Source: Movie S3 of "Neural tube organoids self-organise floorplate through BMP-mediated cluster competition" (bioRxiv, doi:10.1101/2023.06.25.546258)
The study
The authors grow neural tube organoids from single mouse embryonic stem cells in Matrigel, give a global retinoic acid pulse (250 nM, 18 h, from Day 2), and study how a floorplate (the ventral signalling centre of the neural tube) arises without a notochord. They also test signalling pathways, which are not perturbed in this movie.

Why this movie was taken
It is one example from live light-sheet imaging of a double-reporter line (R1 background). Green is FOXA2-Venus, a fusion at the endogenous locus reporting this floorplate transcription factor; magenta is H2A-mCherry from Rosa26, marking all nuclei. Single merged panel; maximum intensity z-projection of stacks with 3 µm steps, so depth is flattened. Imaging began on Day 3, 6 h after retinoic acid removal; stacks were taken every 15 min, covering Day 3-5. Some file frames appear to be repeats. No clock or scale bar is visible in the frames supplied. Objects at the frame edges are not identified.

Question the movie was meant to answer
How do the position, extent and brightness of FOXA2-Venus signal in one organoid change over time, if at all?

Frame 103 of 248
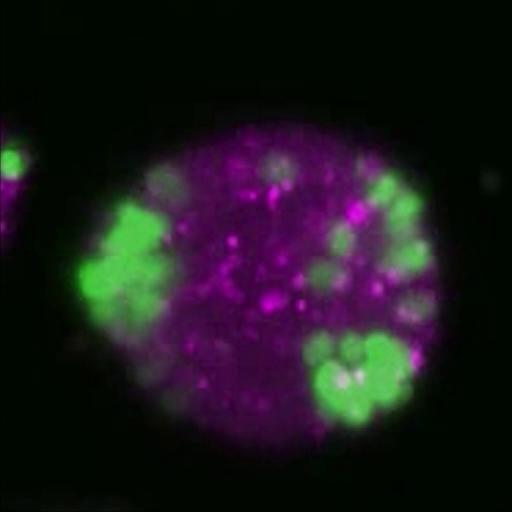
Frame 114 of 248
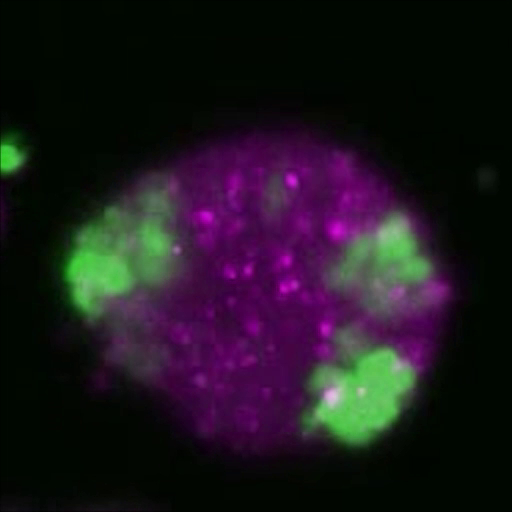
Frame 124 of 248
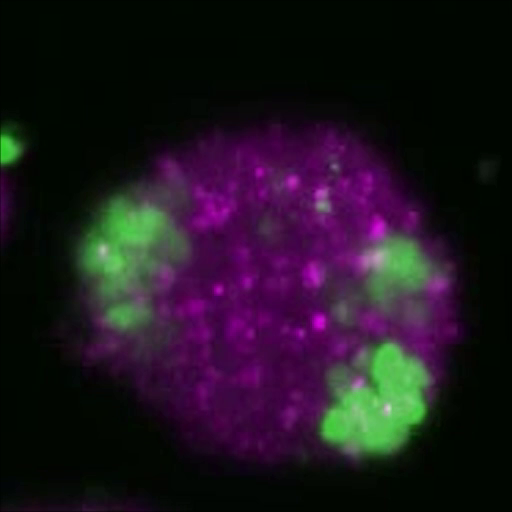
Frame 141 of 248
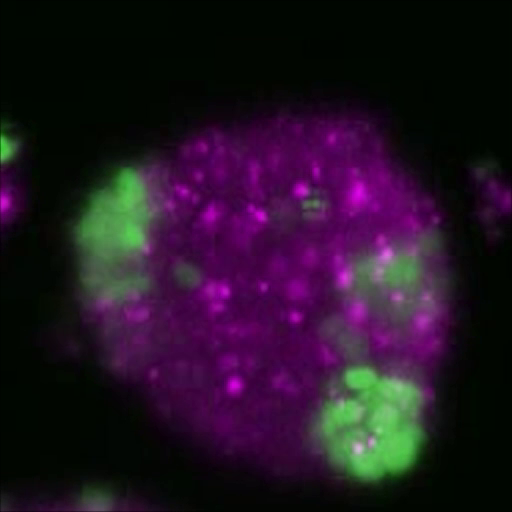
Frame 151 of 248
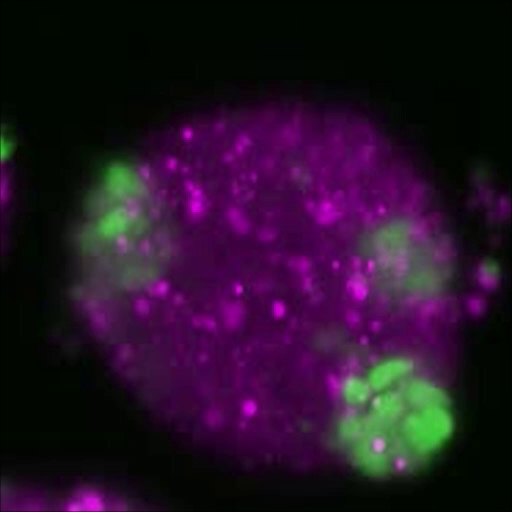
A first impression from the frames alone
Two established FOXA2-high foci switch off where they stand while a third survives. Frames: at 89-103 the opposite-flank focus is as strong as the lower one. By 151 it has shrunk to two distinct cells in haze, and by 183 it is nearly gone. The upper focus fades earlier. Neither travels to the lower cluster, and my notes record level H2A-mCherry in both regions. Knowledge: FOXA2 and Shh are usually thought to reinforce each other, so bright, grouped cells would be expected to stay on. Inference: a group-level competition, perhaps through a secreted inhibitor or a limiting factor, can reverse an apparently committed floorplate state. Sinking in depth or selective cell death is not excluded.

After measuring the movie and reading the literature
Two of three floorplate patches fade in place
In one small organoid, two of three glowing patches of would-be floorplate cells slowly lose their floorplate marker while the third keeps it, which is exactly the "extinction" event that the paper filmed this organoid to show and already plots.

What cannot be tested here comes first. No nucleus can be followed in a depth-flattened movie, and nothing was perturbed, so neither the identity of the fading cells nor the cause of fading is shown.

What is seen is clear. By about 12-20 h this organoid has three FOXA2-Venus patches: left flank, upper right and lower right. Two of the three then fade. With repeated frames removed, frames 103-183 span 16 h, and summed Venus falls 1718 -> 856 -> 153 in the left patch and 969 -> 523 -> 89 in the upper, against 1526 -> 1752 -> 1436 in the lower. Across 16 measurement settings the left ends at 1-31% of its peak, the upper at 7-47% and the lower at 87-94%; the upper starts first in all 16. This supports the first reader's order and overturns my earlier view that both began together.

H2A-mCherry stays level or rises at both fading sites, and nuclei turn pale rather than leaving a hole. The left patch never approaches the winner. The upper does drift closer, with bright fragments between, so 'in place' is firm for one of two losers.

Several measurements cut the other way. The bright patches are display-clipped, so equal strength is unproven. The survivor's own brightest area shrinks, and it dips at 33-39 h. Bright H2A puncta more than double at the left patch, so some death is likely. Level H2A could also come from neighbours moving into the projection, although the authors inspected x,z views.

Of three organoids on film, loss of bright compact patches appears in one. A second shows weak diffuse green fading with level H2A, and in a third patches merge.

Falling FOXA2-Venus in cells that mostly remain is the best reading. The proposed surprise is weaker: SHH appears only from Day 5 and clustering occurs without Shh, so these are precursors rather than committed floorplate.

Figure 2D presents this very organoid as its 'Extinction' example and plots all three patches. The paper infers competition from cluster counts and supports a BMP4-NOGGIN mechanism with pSMAD patterns and perturbations. One caution: 14 of 52 single clusters also vanish, and removing possible sorting cases weakens my own independence test from p = 1.7e-6 to 0.011 or 0.35; whether such cases were counted is not stated in the text I read.

The observation is real and the competition idea is reasonable, but both are the paper's stated result. The H2A comparison is the only small addition.

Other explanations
1. Death or extrusion as main cause, 15%; a minor part is likely. For: bright H2A puncta at the left rise 1.2 to 2.9 per 10,000 px, relatively more than in the rest (3.3 to 4.1); debris outside the right flank from about frame 141; bright specks persist on the left rim. Against: H2A does not drop, the fade is graded, puncta are commoner at the survivor. No caspase test possible.

2. Sinking in depth or light loss with growth, 10%. For: haze; area rises 93,000 to 134,000 px; the survivor also dips at 33-39 h. Against: H2A does not fall in step; authors' x,z check. A neighbour moving into the projection could hold H2A level, so this is not excluded.

3. Dilution by division. Rejected alone: it preserves summed signal, yet the left falls to 24-31% even without threshold.

4. Bleaching or rescaling. Rejected as main cause: lower sum rises to about 32 h under the same settings, though its clipped area shrinks.

5. Sorting into the winner. Rejected for the left; possible part for the upper.

6. Cell-autonomous loss without competition, about 35% here: 14 of 52 single clusters vanish too. My free-rate test on 16/75/11 rejects independence (p = 1.7e-6), p = 0.011 if 35% of the 75 (sorting only) are removed, p = 0.35 if 55% are. Also, 2-to-0 outcomes exceed expectation (16 against 7), which fits mutual inhibition but also a higher loss rate per cluster in two-cluster organoids. Using 2E percentages on 2F counts is my assumption.

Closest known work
Source preprint 10.1101/2023.06.25.546258 (opened): same organoid, same event, same explanation. Left as new: only the H2A comparison at the fading sites, a small control.
PMC7563139, Compete or Coexist? (opened, passages): theory in which several spots resolve to one by competition for a shared resource; differs in being protein clusters inside cells, on minutes.
PMC8159931, human neural tube organoids under actuation (not opened, search result only): related system cited by the source, which says such human studies used fixed time points.
PMC10369253, polarized human spinal cord organoids (not opened, search result only): symmetry breaking; no patch extinction in the text shown.
Searches returned no journal version of the source and no other report of FOXA2 cluster extinction; this search is limited to titles and abstracts of open papers.

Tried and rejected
Shared start of decline in both losers: held for one setting, failed across 16, where the upper starts first; withdrawn. Repeated frames removed, trend unchanged. Bleaching, dilution and left-patch migration rejected as main causes. H2A puncta as a sign of selective death: not decisive. Region centres were set by hand and then followed by weighted centroids, the same in all 16 settings, so they do not test centre placement. S1/S2 regions are coarse sectors, S5/S6 judged by eye only. Recalculation of cluster counts rests on an assumption about sorting cases.

